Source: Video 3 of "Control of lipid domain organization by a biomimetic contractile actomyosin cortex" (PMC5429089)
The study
The authors build a cell-free minimal actin cortex, in which actin filaments are tethered to an artificial phase-separated lipid membrane, and ask how actin binding and myosin activity relate to the lateral organization of the lipid domains.

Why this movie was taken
It belongs to the experiments in which myosin filaments and ATP are added to the assembled cortex. There are no cells. The membrane is a flat bilayer on mica (DOPC:DPPC:cholesterol 1:2:1) with liquid-disordered (Ld) and liquid-ordered (Lo) domains. Biotinylated actin filaments (rabbit muscle actin) are linked through neutravidin to a biotinylated lipid. Left panel: DiD, which labels Ld domains (bright; Lo is dark). Middle: actin filaments labelled with Alexa-488-phalloidin. Right: merge, DiD red and actin green. TIRF microscopy, one image every 5 s, 200 frames, about 16.6 min; printed clock 0 to 995 sec. Scale bar 10 µm. The exact time of myosin addition relative to 0 sec is not stated.

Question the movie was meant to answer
What happens, if anything, to the actin layer and to the shape, position and number of the lipid domains over time with myosin and ATP present?

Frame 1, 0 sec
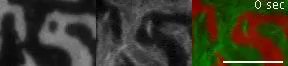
This minimal cortex couples a two-phase lipid bilayer to a thin layer of actin filaments. DOPC-rich Ld domains, marked by DiD, coexist with more tightly packed, DPPC- and cholesterol-rich Lo domains, and line tension at their boundaries favours short, smooth outlines. Neutravidin links each filament at several points to biotinylated lipids, so a filament can hold together the phase its anchors prefer. Myosin filaments bind several actin filaments at once and, using ATP, slide them; through the anchors, that force could drag, deform, merge or split domains. The experiment tests whether it does.

At 0 sec the actin sits on the Lo phase: its signal there is about three times that over Ld, so the anchors evidently partition into Lo. In related membranes the phase preference depends on the biotinylated lipid used, some favouring Lo and others Ld (PMC3957580). The Lo phase forms broad connected regions, an elongated inlet and one small island about 1.4 µm across, enclosed by Ld. That island carries an actin bundle about 2.5 µm long, which reaches past its lower edge over Ld. Elsewhere the actin is a fairly even meshwork with a few brighter strands, and no dense contracted foci are visible. Filaments probably help keep the Lo outlines elongated against line tension. Myosin is unlabelled, so one frame cannot show whether it is already pulling.

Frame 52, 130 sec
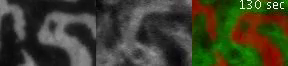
The actin layer stays quiet until about 90 sec and then begins to rearrange, while the lipid domains barely respond. Between about 100 and 125 sec the parallel strands of the meshwork lose their original pattern, filaments gather into fewer, brighter lines around small clearings below the hook-shaped Ld band, and the island's bundle shifts until its lower part lies over Ld. This is probably the onset of myosin contraction, with motors sliding filaments past one another and pulling the meshwork together; in a similar minimal cortex, foci formed after myosin filaments were added and only in a narrow range of ATP (PMC3545444). Flow from adding myosin could contribute.

At 130 sec the actin image alone is blurred, so the sudden loss of fine strands and of the island's bundle there says nothing about the filaments. The Ld outlines stay sharp. No Lo region has clearly emptied of actin yet, the island persists, and no domain has merged or split. The anchors, free to diffuse, probably let filaments slide over the fluid membrane before whole domains follow.

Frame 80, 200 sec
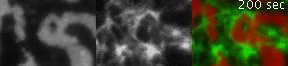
The actin network is now contracting into clusters, and the Lo phase has begun to move with it. By 140 sec filaments form distinct bundles, including an arc along the hook-shaped Ld band. From about 150 sec they draw into foci below the hook and beside the inlet, joined by 200 sec by another near the lower-left Ld tip, while neighbouring areas empty. This progressive, local gathering fits myosin sliding filaments together better than flow from adding it.

The Ld outlines roughen after about 165 sec: a notch cuts the hook's upper edge, the lower-left tip kinks, and the band narrows between the hook and its lower arm, where foci flank it. Clustered anchors probably drag Lo lipid inward there faster than line tension can smooth the boundary. The band remains connected and the island persists.

The island's actin strand is sharply resolved at 140 sec, running from the island across Ld toward the hook's lower edge, and by 200 sec only a spot remains within the island. The strand may have been pulled out, shortened or broken; such breakage by myosin filaments has been seen on membrane-bound actin (PMC3545444).

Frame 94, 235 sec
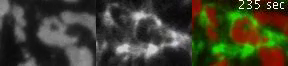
Contraction is now concentrated in a few linked nodes, and the actin seems to be cutting through Ld domains in several places. The two foci below the hook become more compact and joined by parallel strands. In the inlet, the outer focus moves inward toward its neighbour, and by 230 sec they form one wedge-shaped cluster. Such convergence, while the meshwork around the nodes thins, is what motors pulling on a connected network should produce.

The Ld phase yields where actin crosses or presses on it. The clearest cut is on the left: the strip's junction with the upper-left corner domain is intact at about 205 sec, but by 235 sec it has become a thin, dim gap with an actin focus growing against it. On the hook, an actin focus sits at the notch as it deepens toward the inlet, although DiD still bridges to the upper arm, and a thin actin strand from the lower focus to the inlet cluster lies along the thinning neck to the lower arm. At the lower-left Ld tip a small bead starts to pinch. Anchored filaments probably carry Lo lipid into these gaps, and line tension could then help the necks pinch. Fine Ld bridges may remain, so fission is not certain. The island persists, smaller and fainter, its actin spot hardly visible.

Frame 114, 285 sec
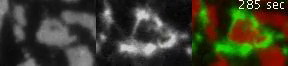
The contracting network is breaking its outer connections and closing into a loop around the hook's Ld domain. The inlet cluster starts as a wedge with strands reaching outward. Between about 250 and 265 sec those strands thin and part, leaving isolated spots, and by 285 sec the cluster has drawn in as a compact arc around the domain's tapered end. Probably myosin tension outgrew the weakest links, so each side retracted toward its own node; in a similar cortex, myosin filaments also break membrane-bound filaments (PMC3545444). A taut, straight bundle now runs from the upper focus down the domain's flank, while the meshwork beyond has largely emptied.

Inside this loop the Ld domain becomes compact and angular. Its necks to both arms keep thinning, but DiD in them still stands at about half of the Ld–Lo contrast, so they may be narrowed bridges rather than completed fission. Anchored actin at the border probably holds Lo lipid in those gaps. On the left, the strip's gap from the corner domain becomes darker still beside its actin focus, which makes fission there probable, and the strip itself narrows at mid-length. The enclosed Lo island fades to a faint patch near the upper edge; it may be shrinking or dispersing, but no opening to the outside Lo phase is resolved.

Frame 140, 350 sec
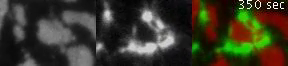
The contracting loop is losing one side and closing up along the other. The taut bundle down the Ld domain's left flank thins steadily, then separates from the upper focus between about 325 and 340 sec, leaving a short fragment at the domain's edge. The upper focus meanwhile rounds up and shifts toward the right flank, where diffuse actin over the domain condenses into a strand linking it toward the inlet cluster. Below, two foci merge into one band whose outer end draws inward. Myosin tension probably broke or pulled out the weaker bundle's end, leaving the opposite connections to dominate; filament severing is possible, since single myosin filaments can break actin in a similar cortex (PMC3545444).

The Ld domain follows, its upper right side flattening along the new strand. The Lo island breaks into faint specks and is barely detectable by 350 sec, perhaps dispersed or drawn to the border. The thinned neck to the lower arm refills: DiD there rises from about half to two-thirds of the Ld–Lo contrast, beside a break in the actin. Where the actin opens, Ld lipid can evidently flow back, so this thinning was still reversible.

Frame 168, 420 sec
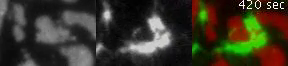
The network is collapsing from an open loop into one L-shaped mass along the Ld domain's right and lower sides. Between about 370 and 395 sec the upper focus fuses with the neighbouring strand, then the combined block moves toward the inlet cluster, while the break between that cluster and the lower band fills in. Myosin probably keeps shortening the remaining links. A thin strand trailing upward from the block suggests an outside attachment. The disconnected left fragment stays until about 405 sec, then curls at the domain's edge, as a piece no longer held taut might.

The Ld domain deforms with the actin: the advancing block hollows out its upper right side, leaving a boot shape, probably as anchors carry Lo lipid inward. Below, the faint DiD bridge withdraws into the lower arm as the actin gap closes, so separation there is now better supported. The boot's toe, still overlapped by actin, nears the upper arm and may touch it; reconnection is unresolved. The left strip and its focus barely change, so the response is local.

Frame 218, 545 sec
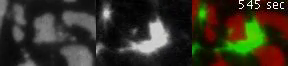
The contraction has slowed from large movements to local compaction, and the actin is consolidating into one L-shaped aggregate. The cleft between the upper block and the inlet cluster narrows from 420 sec and is nearly gone by 500 sec, while the lower arm thickens near the corner and its outer end thins to a tail pointing toward the lower-left focus. Myosin is probably still drawing in the remaining slack, with the tail and the strand at the block's top as tethers under tension. The saturated signal hides any further densification inside. The detached fragment on the Ld domain dwindles to a spot.

The Ld domain loses its boot shape. DiD in the toe, lying under the dense actin, falls by more than a third to a dim, patchy level with a few brighter specks by 545 sec, leaving a blocky body whose right edge follows the actin. The body itself gains area as the toe fades, mostly by 480 sec and at its free upper end. Crowded anchors therefore probably favour Lo lipid under the aggregate and squeeze Ld lipid back into the body, with some left in unresolved patches. Between the body and the upper arm, dim DiD still fills part of the gap and only begins to clear near the end, so a fine connection there cannot be excluded. The domains farther away barely change.

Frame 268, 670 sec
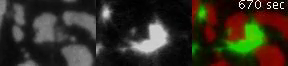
The actin has almost stopped contracting, and the membrane is now mostly relaxing around it. The L-shaped aggregate holds its position and outline, with only slight trimming: its tail toward the lower-left focus becomes fainter and shorter, most clearly by 670 sec, while a weak strand remains at the block's top. The motors have probably run out of slack to shorten or are stalled in a dense, jammed network; ATP depletion would look the same, unless ATP was regenerated as in a related cortex (PMC3545444). Saturation hides internal rearrangement.

The main membrane change is at the upper arm: the dim DiD that had partly filled its gap to the body clears between about 545 and 640 sec, and the arm's end draws back slightly, so separation there is now well supported. The Ld body rounds at its free upper end, as line tension would produce, but keeps its straight borders against the actin and an indentation beside the remaining fragment. The aggregate therefore probably acts as a fixed boundary, its anchors holding Lo lipid, even without visible contraction. DiD under it dims a little further, and faint specks persist, so the toe has not been fully cleared. At the lower-left Ld tip, the small spots formed earlier stay in place without separating clearly further, and other domains barely change.

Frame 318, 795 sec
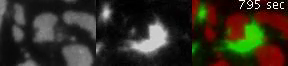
The cortex has settled into a nearly static state, in which the contracted actin holds the membrane pattern without visibly moving it. Over these 125 s the L-shaped aggregate keeps its position and outline. Its tail and the weak strand at the block's top persist with only small fluctuations, so the tail's earlier shortening has not clearly continued. Stalled motors in a jammed network, or exhausted ATP, remain equally possible.

The Ld body keeps its straight borders against the actin and the indentation beside the remaining fragment. In a fluid membrane, line tension should round these features, so their persistence supports the idea that anchored actin pins the boundary, probably passively by crowding Lo-preferring anchors. Faint Ld specks remain under the aggregate, perhaps trapped there. The left Ld strip consists of two lobes with a narrow gap, already present at 670 sec, beside its own actin focus; its earlier narrowing may therefore have ended in fission, though a fine bridge could be unresolved.

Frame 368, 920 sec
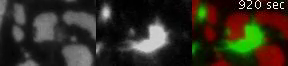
The cortex shows no clear change over these 125 s, so the arrested state has now lasted about 250 s. The L-shaped actin aggregate, its tail, the strand at its top and the separate foci all stay in place, with only frame-to-frame flicker. Any remaining motor force is therefore balanced or too weak to move the network, and stalled myosin still cannot be told from exhausted ATP.

The Ld body keeps its straight borders along the aggregate and its indentation beside the small actin fragment. Slow lipid flow on mica could help preserve such shapes, but the body's free end rounded earlier within a few minutes, so local pinning by anchored actin remains the better explanation. The Ld specks near the aggregate flicker without rejoining the body, and the two lobes of the left strip stay apart, which modestly strengthens the case for fission there. The contraction thus seems to have left a lasting rearrangement of the domains.

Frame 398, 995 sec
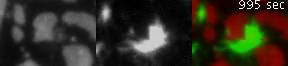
The cortex ends the recording still arrested: neither the actin nor the domains change beyond frame-to-frame flicker over the last 75 s. The L-shaped aggregate keeps its outline, tail and outer strand, and the Ld body keeps its borders along the actin and its indentation beside the small actin fragment. The Ld spot at the aggregate's outer edge stays separate, as do the two lobes of the left strip. After about 325 s of near stasis, anchored actin probably still pins these boundaries against line tension, whether the myosin is stalled or out of ATP.

Over the whole movie, actin contraction preceded and accompanied the local deformation, narrowing and probable splitting of Ld domains. The changes follow the actin foci: the central domain was cut and reshaped by the main network, the left strip parted from the corner domain beside its own focus, and stretches of Ld boundary far from any focus changed much less. That timing and location support force transmitted through Lo-preferring anchors, although without a control lacking myosin or ATP this movie alone cannot prove it.

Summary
This minimal cortex couples a fluid two-phase membrane to actin through anchors that evidently prefer the Lo phase. At 0 sec, a fairly even meshwork covers Lo, and the central Ld domain is a continuous hook with two arms. Actin stays quiet until about 90 sec, then gathers into bundles and foci by 150–200 sec, probably because unlabelled myosin filaments slide actin filaments together. From about 165 sec the Ld borders roughen. Between about 205 and 265 sec the left Ld strip parts from the corner domain beside an actin focus, while the hook's necks narrow where actin crosses or presses on them. Between 250 and 340 sec outer links and one flank of the actin loop give way; the remaining network collapses into an L-shaped aggregate by about 420 sec and compacts until about 545 sec. The central Ld body is reshaped and probably separates from its lower arm by 420 sec and from its upper arm by about 640 sec, while the enclosed Lo island fades by 350 sec. After 670 sec almost nothing moves, and straight borders persist against line tension, probably because anchored actin pins them.

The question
The movie answers this partly. It clearly shows actin changing from a meshwork to dense aggregates (0, 235 and 420 sec), and Ld domains changing shape. Part of the Ld domain under the actin is lost, mostly between 360 and 600 sec, while the neighbouring body grows, leaving a blocky body and specks. Ld pieces become more numerous, through probable fission of the hook and of the left domain, while the Lo island disappears. Domain positions and outlines change mainly near actin foci; the final pattern lasts to 995 sec. Actin reorganizes first, which supports myosin-driven force transmitted through anchors, and in a similar cortex foci formed only with myosin filaments and low ATP (PMC3545444). Causation remains unproven here: myosin is unseen, its addition time is unknown, there is no control without myosin or ATP, and fine Ld bridges could be unresolved.

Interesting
First, Lo areas stay Lo after losing most of their actin: actin signal there falls about sixfold while DiD exclusion does not change. Anchors may flow through the Lo phase with the filaments, so actin would be dispensable for maintaining that phase over minutes. I am fairly sure of the observation, less of the anchor flow; labelled neutravidin imaged beside actin would test it.

Second, the thinned neck to the lower Ld arm partly refilled between about 310 and 350 sec beside a break in the actin, then emptied as that break closed. A single gap in the anchored actin may thus decide whether an Ld neck reopens or pinches. Confidence is moderate, since the neck is near the resolution limit; cutting the actin beside a neck with a laser should let Ld lipid return. In the same spirit, a small actin fragment stays beside an indentation in the Ld body from about 545 sec to the end although the body's free end rounds, so few anchors may suffice to pin a boundary.

Third, an Ld spot at the aggregate's outer edge keeps its brightness to the end without rejoining the body, while the Ld signal under the aggregate slowly dims. Dense anchored actin may block coalescence and clear Ld lipid only slowly. Confidence is low, because bridges could be unresolved; DiD photobleaching recovery would test connectivity, and depolymerizing the actin would test whether the spot then merges.

